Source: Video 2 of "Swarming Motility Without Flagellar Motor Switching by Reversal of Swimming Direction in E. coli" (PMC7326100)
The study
The authors grow Escherichia coli as swarms on soft Eiken agar containing the surfactant Tween 20, and track single cells to compare the movement of wild-type bacteria with that of a cheY deletion mutant (strain HCB1736), whose flagellar motors do not switch rotation direction.

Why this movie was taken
It is one of three example recordings of individual cheY mutant swarmer cells on the swarm agar plate. A small fraction of the cells carry a plasmid expressing mCherry, which fills the cell body and is shown here as white on grey; the unlabelled neighbours that crowd around them are not visible, and neither are the flagella. Single panel, epifluorescence, 40x dry objective, plate held at 30°C. Frames are 0.04 s apart (25 per second), with a printed clock from 0.00 to 1.08 s. Scale bar 3 µm. The region of the swarm filmed is not stated for this movie.

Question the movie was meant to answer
How do the position, direction of travel and body orientation of a cheY mutant cell change over about one second in a swarm?

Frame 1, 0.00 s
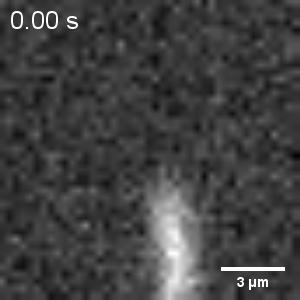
A single cheY mutant swarmer, its cytoplasm filled with mCherry, lies among densely packed, unlabelled siblings in the thin fluid film on the agar, where Tween 20 lowers surface tension. From other work, E. coli pushes itself with several flagella, each turned by a proton-driven rotary motor. Counterclockwise rotation gathers the filaments into a bundle behind the body, and phosphorylated CheY binding to the motor triggers the clockwise turns that loosen the bundle and let a cell tumble or reverse. Without CheY the motors should stay counterclockwise, so this cell should keep pushing. Any turn would then have to come mostly from collisions, neighbours' flows, the nearby surface or flexing of its bundle. The recording tests how position, travel direction and body axis change together under that constraint.

At the start, the cell is a long rod with its axis nearly parallel to the direction into the field: at least 5 µm of body is visible and the rear part continues beyond the edge, consistent with the elongation typical of swarmers. Its inner end fades gradually, perhaps from movement during the exposure or tilt out of focus. One frame cannot show whether it is swimming, or which pole leads.

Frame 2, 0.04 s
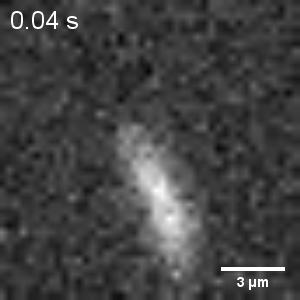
The cell swims pole-first into the field, turning as it goes. The inner pole leads, and both poles are now in view. The body advances about 2–3 µm in 0.04 s, or roughly 50–75 µm/s, although its blurred ends make this approximate. That is faster than the 20–30 µm/s typical of E. coli swimming alone in liquid, so its flagellar thrust is probably helped by the flow of neighbours moving the same way. The cell spans about 7 µm, including smear from moving during the exposure.

Its axis also swings about 15–20° to its left, and its path tilts the same way, so heading and body stay roughly aligned, as expected if a bundle is pushing from behind. Thermal rotation would turn a rod this long only a few degrees in that time. A sideways push or shear from unseen neighbours is more likely, though a shifting bundle is also possible. A CheY-triggered tumble should not be available to this mutant.

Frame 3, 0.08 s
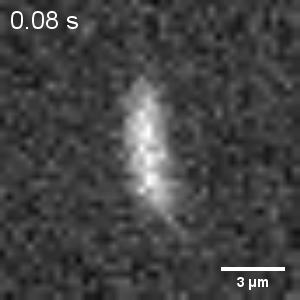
The cell keeps driving forward with the same pole leading, but its body now swings back to its right, undoing much of the earlier leftward turn. Its centre advances about 2.4 µm, roughly 60 µm/s, so the high speed persists, as expected if its flagella keep pushing while the surrounding flow carries it along. The frames cannot separate those two contributions.

The axis rotates about 10–15°, and the path of the centre lies between the old and new axes, so heading and body remain closely matched. The rapid change in turning sense argues against steady circling along a surface as the main cause. It fits alternating nudges or shear from unseen neighbours, though wobble is another possibility, since an E. coli body counter-rotates against its bundle and can rock from side to side. The cell neither stops nor reverses, consistent with motors that do not switch. The faint streak behind the rear pole cannot be read as the bundle, because the flagella are unlabelled.

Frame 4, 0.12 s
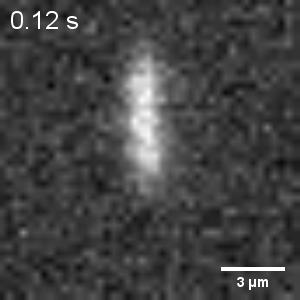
The cell keeps swimming with the same pole leading, but it slows and runs straighter. Its centre advances about 1.3–1.6 µm, or roughly 35–40 µm/s against about 60 µm/s before. The body axis turns by only a few degrees, too little to measure reliably through the blur, and the cell still travels nearly along its own length, as expected if its flagella are pushing from behind.

At this scale drag stops a bacterium almost instantly once the push ends, so coasting cannot contribute: speed follows the forces and flow of the moment. Motors locked counterclockwise should give fairly steady thrust, so the slowdown probably reflects a weaker carrying flow or neighbours blocking the way, though a less effective bundle is possible. The cell's narrower outline fits less sideways sweep during the exposure, but better focus would look similar. The pause in turning suggests that the earlier swings were brief disturbances, although a slow wobble near its midpoint remains possible.

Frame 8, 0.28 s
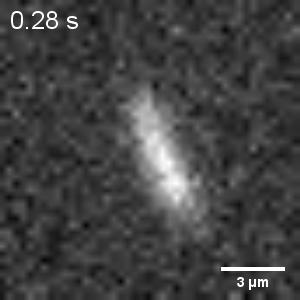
The mutant stops and then backs up without turning its body around, although its motors should not switch direction. Its centre stays almost still from about 0.12 to 0.20 s. The cell then backs along its own axis with the former rear pole leading, covering roughly 2 µm by 0.28 s and reaching nearly 40 µm/s. Its axis turns about 20° to its left, beginning during the stall. At first only the rear pole moves sideways, as if the front were held; then both poles swing, to opposite sides, so any hold on the front was brief.

Backward travel still follows the body axis. Probably neighbours or a wetting boundary blocked the front, and then either its flagella regrouped behind the other pole, still turning counterclockwise, or surrounding cells and flow carried it back. Regrouping without a motor switch is a real option. In a companion recording of a cheY mutant swarmer with labelled flagella, filaments leave the bundle and gather at the opposite end over roughly 0.2 s. In mucus films, a stopped body can make the bundle buckle and re-form on the other side (PMC6609767). This cell's flagella are unlabelled, so both explanations stay open. The slowing at 0.12 s now looks like the approach to this stall.

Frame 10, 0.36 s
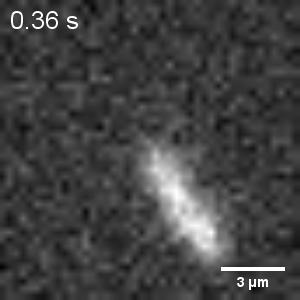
The mutant keeps travelling backward, with the former rear pole still in front. This makes the reversal more than a brief recoil from whatever stopped it. The cell covers another 2–2.5 µm, at roughly 35 µm/s at first and then nearer 25 µm/s. Those speeds lie near the range known for E. coli swimming alone, so a bundle re-formed behind the new trailing pole could supply the push without any motor switching. Speed alone does not establish this, because a backward flow of neighbours could carry the cell just as fast.

The body turns a further 9° or so to its left, faster in the first half of the interval than in the second. Travel stays within about 5° of the body axis, so the cell slides backward along a gently curving track, with no measurable sideways slip. Either a push along the body or a narrow path between aligned neighbours would give this. The new heading thus comes from a change of leading pole plus gradual steering, with no end-over-end turn.

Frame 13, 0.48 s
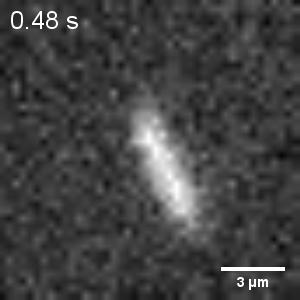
The mutant stops backing up and moves forward again, led by the pole that led at the start. Its centre hardly moves from 0.36 to 0.40 s, then advances about 0.7 µm and 1 µm in the next two steps, building up to roughly 25 µm/s, an ordinary lone-swimming speed.

It returns along the same curved track that it made while backing, within about 0.1 µm, and holds nearly the same body angle at each point. Its 7–9° turn to the right therefore undoes the earlier leftward turn, and needs no separate nudge. Probably aligned neighbours form a lane that guides it both ways, although cell and surroundings could also have shifted back and forth together. Bacteria that reverse in mucus films also retrace their path (PMC6609767).

The two changes of leading pole come only about 0.2 s apart, and the second takes no more than about 0.04–0.08 s. One regrouping takes roughly 0.2 s in the labelled-flagella companion recording, and about 0.6 s in mucus (PMC6609767), so two complete flips would have to be unusually fast. The quick return modestly favours a bundle that stayed in place while something pushed the cell back. Another possibility is flagella pulling from both ends at once, as the companion cell shows midway through its reorganisation.

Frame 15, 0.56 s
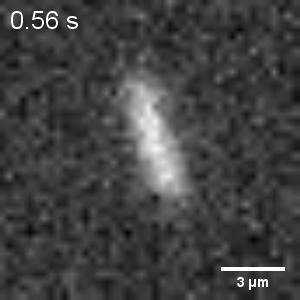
The mutant keeps swimming forward with its original leading pole in front, so the return to forward travel is sustained. It slows somewhat: its centre advances about 1.5 µm over 0.08 s, roughly 18–20 µm/s, at a similar pace in both halves and about two-thirds of the speed of the preceding step. A bundle that stayed behind the original rear pole would drive this steady travel, but so would one that had flipped and returned, so it does not separate the two.

A constant counterclockwise drive does not fix the cell's speed. Here it moves no faster than a typical lone swimmer, so neighbours or an opposing flow are probably absorbing some of its thrust, although a less effective bundle would look the same. Its axis turns another 7° or so to its right, and its path still follows the body. Centre and axis still match the track laid down while backing, to about 0.1 µm and 1°. The turn is thus steady steering along that curve, which strengthens the idea of a guiding lane between neighbours.

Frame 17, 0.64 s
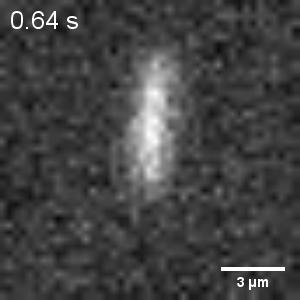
The mutant slows almost to a stop and pivots, so its body changes direction with little travel. In the first 0.04 s its axis swings about 17–18° to its right, then about 5° more. Its centre advances only about 0.6 µm during the swing and 0.3 µm afterward, falling to roughly 8 µm/s. Its centre is still close to the backward track, but the body no longer holds the angle it had there, so this turn is new.

The cell is now within about half a micrometre of where it first stalled. Slowing twice at one place suggests something persistent there, such as a slow neighbour or a boundary, though two unrelated encounters are possible. The poles sweep to opposite sides, the rear about twice as far as the front, so the body turns about a point ahead of its middle. A partly hindered front with a free rear would do this; so would shear or swirling flow among neighbours, or opposing nudges at the two ends. A bundle splaying or shifting could also twist the cell and reduce its thrust, even with every motor turning counterclockwise. Thermal rotation would give only a few degrees.

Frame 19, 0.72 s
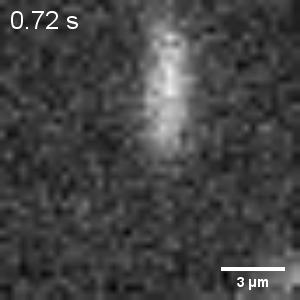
The mutant creeps forward, then picks up speed with its original leading pole in front, so the slowdown was brief, as it could be if its motors kept turning counterclockwise throughout. Its centre moves about 0.5 µm by 0.68 s, passing within about 0.3 µm of where it first stalled, then about 1.3 µm in the next 0.04 s, roughly 33 µm/s. This time it gets past that place, perhaps because the pivot gave it a new angle, or because whatever blocked it has moved. The body tips a degree or two further to its right and then swings back about 5°, leaving little net turn.

Here heading and body part company: the last step points roughly 20–25° to the right of the body axis, a sideways shift near 0.5 µm. A rear bundle pushes mainly lengthwise, so neighbours or a cross-flow probably carried the cell sideways while thrust helped drive it forward. Blurred ends make the angle approximate, but no earlier step shows so large a mismatch while the cell is travelling fast. A faint glow entering at the field's margin may be another mCherry-labelled sibling, too distant to be the one pushing.

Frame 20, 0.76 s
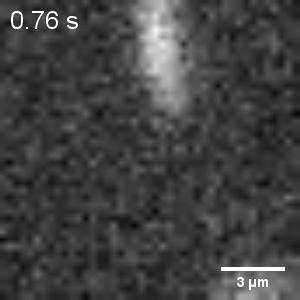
The mutant speeds up and swims out past the field's edge, original leading pole first, while turning to its left. Its rear pole advances about 2 µm in 0.04 s, roughly 50 µm/s, the fastest travel since the opening burst. That again exceeds typical lone swimming, so neighbours moving the same way are probably carrying a cell whose own flagella are also pushing.

The body swings about 10° to its left, mainly as the front moves sideways while the rear keeps nearly to its line, reversing about half of the pivot seen at 0.64 s. Because the front is now at or beyond the edge, the centre's path must be estimated, but it lies close to the body axis. The sideways slip at 0.72 s was therefore brief, as a passing push or cross-flow would be. This turn happens during fast forward travel, so it needs neither a stall nor a tumble; local shear or a nudge is the likeliest cause.

The broader, brighter glow well behind the cell strengthens the case for another mCherry-labelled sibling.

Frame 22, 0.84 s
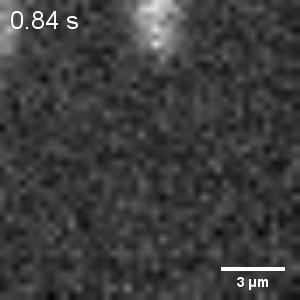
The mutant makes one more fast push along its body axis, then stalls abruptly. Its rear pole advances about 2.3–2.5 µm by 0.80 s, roughly 60 µm/s, matching the opening burst. It then shifts by less than about 0.3 µm in the next 0.04 s, no more than the blur. Since a bacterium cannot coast, the forces on it must have changed within about one frame. With motors that should not switch, the likeliest cause is that neighbours blocked the front or the carrying flow died or opposed the thrust; a disturbed bundle remains possible. The front lies outside the field, so an obstacle there cannot be seen.

The rear pole follows the leftward line set at 0.76 s, so the fast step again fits thrust plus flow along the body. Only about 2.5 µm of the cell remains visible, too little to measure its axis well.

The glow behind shrinks and vanishes by 0.84 s, as a labelled sibling skirting the field would. Another glow, probably a different sibling, appears at the margin to the cell's left.

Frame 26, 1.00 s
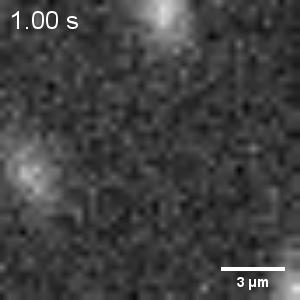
The mutant stays stalled for at least another 0.12 s, its longest pause so far, even though its motors should still be turning counterclockwise. Its rear pole shifts back and forth along the body by only about half a micrometre until 0.96 s. The pole also drifts roughly 0.7 µm to the cell's right, and the visible rear tilts as it would in a leftward turn, by perhaps 20°. By 1.00 s the rear looks straighter and may have advanced 0.5–1 µm, but blur and the short visible length leave both uncertain. Neighbours probably block the hidden front while others nudge the free rear; a disturbed bundle could also stop it.

The glow to its left proves to be another labelled sibling, travelling inward and roughly opposite to the first cell's original direction, at about 50 µm/s in the last step. The stall is therefore local, about 9 µm from fast traffic. Such opposing movement would create the shear proposed earlier. The sibling's broad blur may mean that it lies at another depth. A third labelled cell enters behind and to the right.

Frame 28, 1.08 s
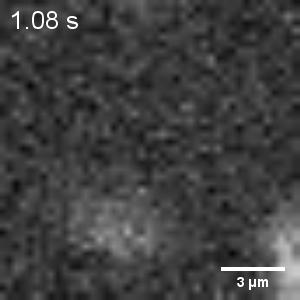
The mutant ends a stall of roughly 0.16–0.2 s and apparently leaves forward, without turning around. Its rear creeps on by another 0.25–0.5 µm by 1.04 s, tilted again as if turning left, then disappears past the edge by 1.08 s. That requires at least about 1.3–1.8 µm, or 30–45 µm/s. The visible rear was already dimmer at 1.04 s, so loss of focus may have helped hide it. A slow start followed by a fast exit fits a block easing while counterclockwise motors kept pushing, probably helped by surrounding flow; a bundle re-forming is also possible.

The labelled sibling speeds up, from roughly 50 to 70 µm/s, and keeps veering to its left, by about 20° in the last step. Its path now runs obliquely across the first cell's exit direction, no longer opposite to it. It spreads and dims, probably from going out of focus plus motion blur. The third cell enters slowly and then faster, roughly along the first cell's exit direction, about 8 µm from the sibling. Such differing motions could supply local shear, so the first cell's stops, backing and turns need no motor switching, although unlabelled neighbours and flagella leave the cause unproven.

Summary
This cheY mutant swarmer should push steadily, because its motors should turn only counterclockwise, yet its motion is strongly intermittent. It enters pole-first at roughly 60 µm/s, slows by 0.12 s and stalls until 0.20 s. It then backs up along its own axis until about 0.36 s, at up to 40 µm/s, without turning around. From 0.40 s it goes forward again, at about 18–27 µm/s, and until 0.56 s it retraces its backward track almost exactly. It slows close to its first stalling place, pivots about 22° by 0.64 s, slips partly sideways at 0.72 s, then speeds forward until 0.80 s. After stalling again for about 0.16–0.2 s, it disappears past the field's edge by 1.08 s, probably by swimming on.

Bacteria cannot coast, so each change reflects the forces and flow of that moment. Neighbours blocking, guiding and carrying the cell probably shape its path on top of flagellar thrust, and its flagella may regroup. Other labelled siblings move in different directions nearby from 0.92 s, but no contact is visible.

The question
Position changes in bursts and pauses, while travel direction reverses twice: to backward after 0.20 s, and to forward after 0.40 s. Body orientation changes far less, staying within about 40° until 0.72 s, with no end-over-end turn. After quick swings of about 16° left and 19° right, the body turns gradually about 30° left through the stall and backing. It then turns about 40° right during forward travel, nearly half of it in one step at 0.60 s. Travel mostly follows the body axis, except for the sideways slip at 0.72 s (20–25°). The pivot at 0.60–0.64 s turns the body with little travel.

The movie answers clearly for this cell until about 0.72 s. After that the answer is partial, because the front leaves the field. It does not establish causes, and one cell cannot support a comparison with wild type.

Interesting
First, the cell backs up about 4.4 µm between 0.20 and 0.36 s although its motors should not switch. The movement is clear, the cause uncertain. Companion recordings with labelled flagella show that cheY mutant swarmers can regroup their flagella at the other end, so a flip needs no switch. The return after only about 0.2 s of backing modestly favours carriage, or flagella pulling from both ends. Labelling flagella as well as cell bodies in such a cell would distinguish these.

Second, the cell returns along its backward track within about 0.1 µm, with matching body angles, and slows again within about half a micrometre of its first stall. The retracing is well measured. A lane between aligned neighbours with something persistent at its end is a guess; labelling all cells in a second channel and imaging faster would show whether the lane and the block exist.

Third, bursts near 60 µm/s at the start and 50–60 µm/s at 0.76–0.80 s exceed typical lone swimming (20–30 µm/s), suggesting a carrying flow. I am fairly confident of the speed excess, less so of the flow. Tracer beads, or labelled cells with paralysed motors in the same swarm, would measure transport without self-propulsion.

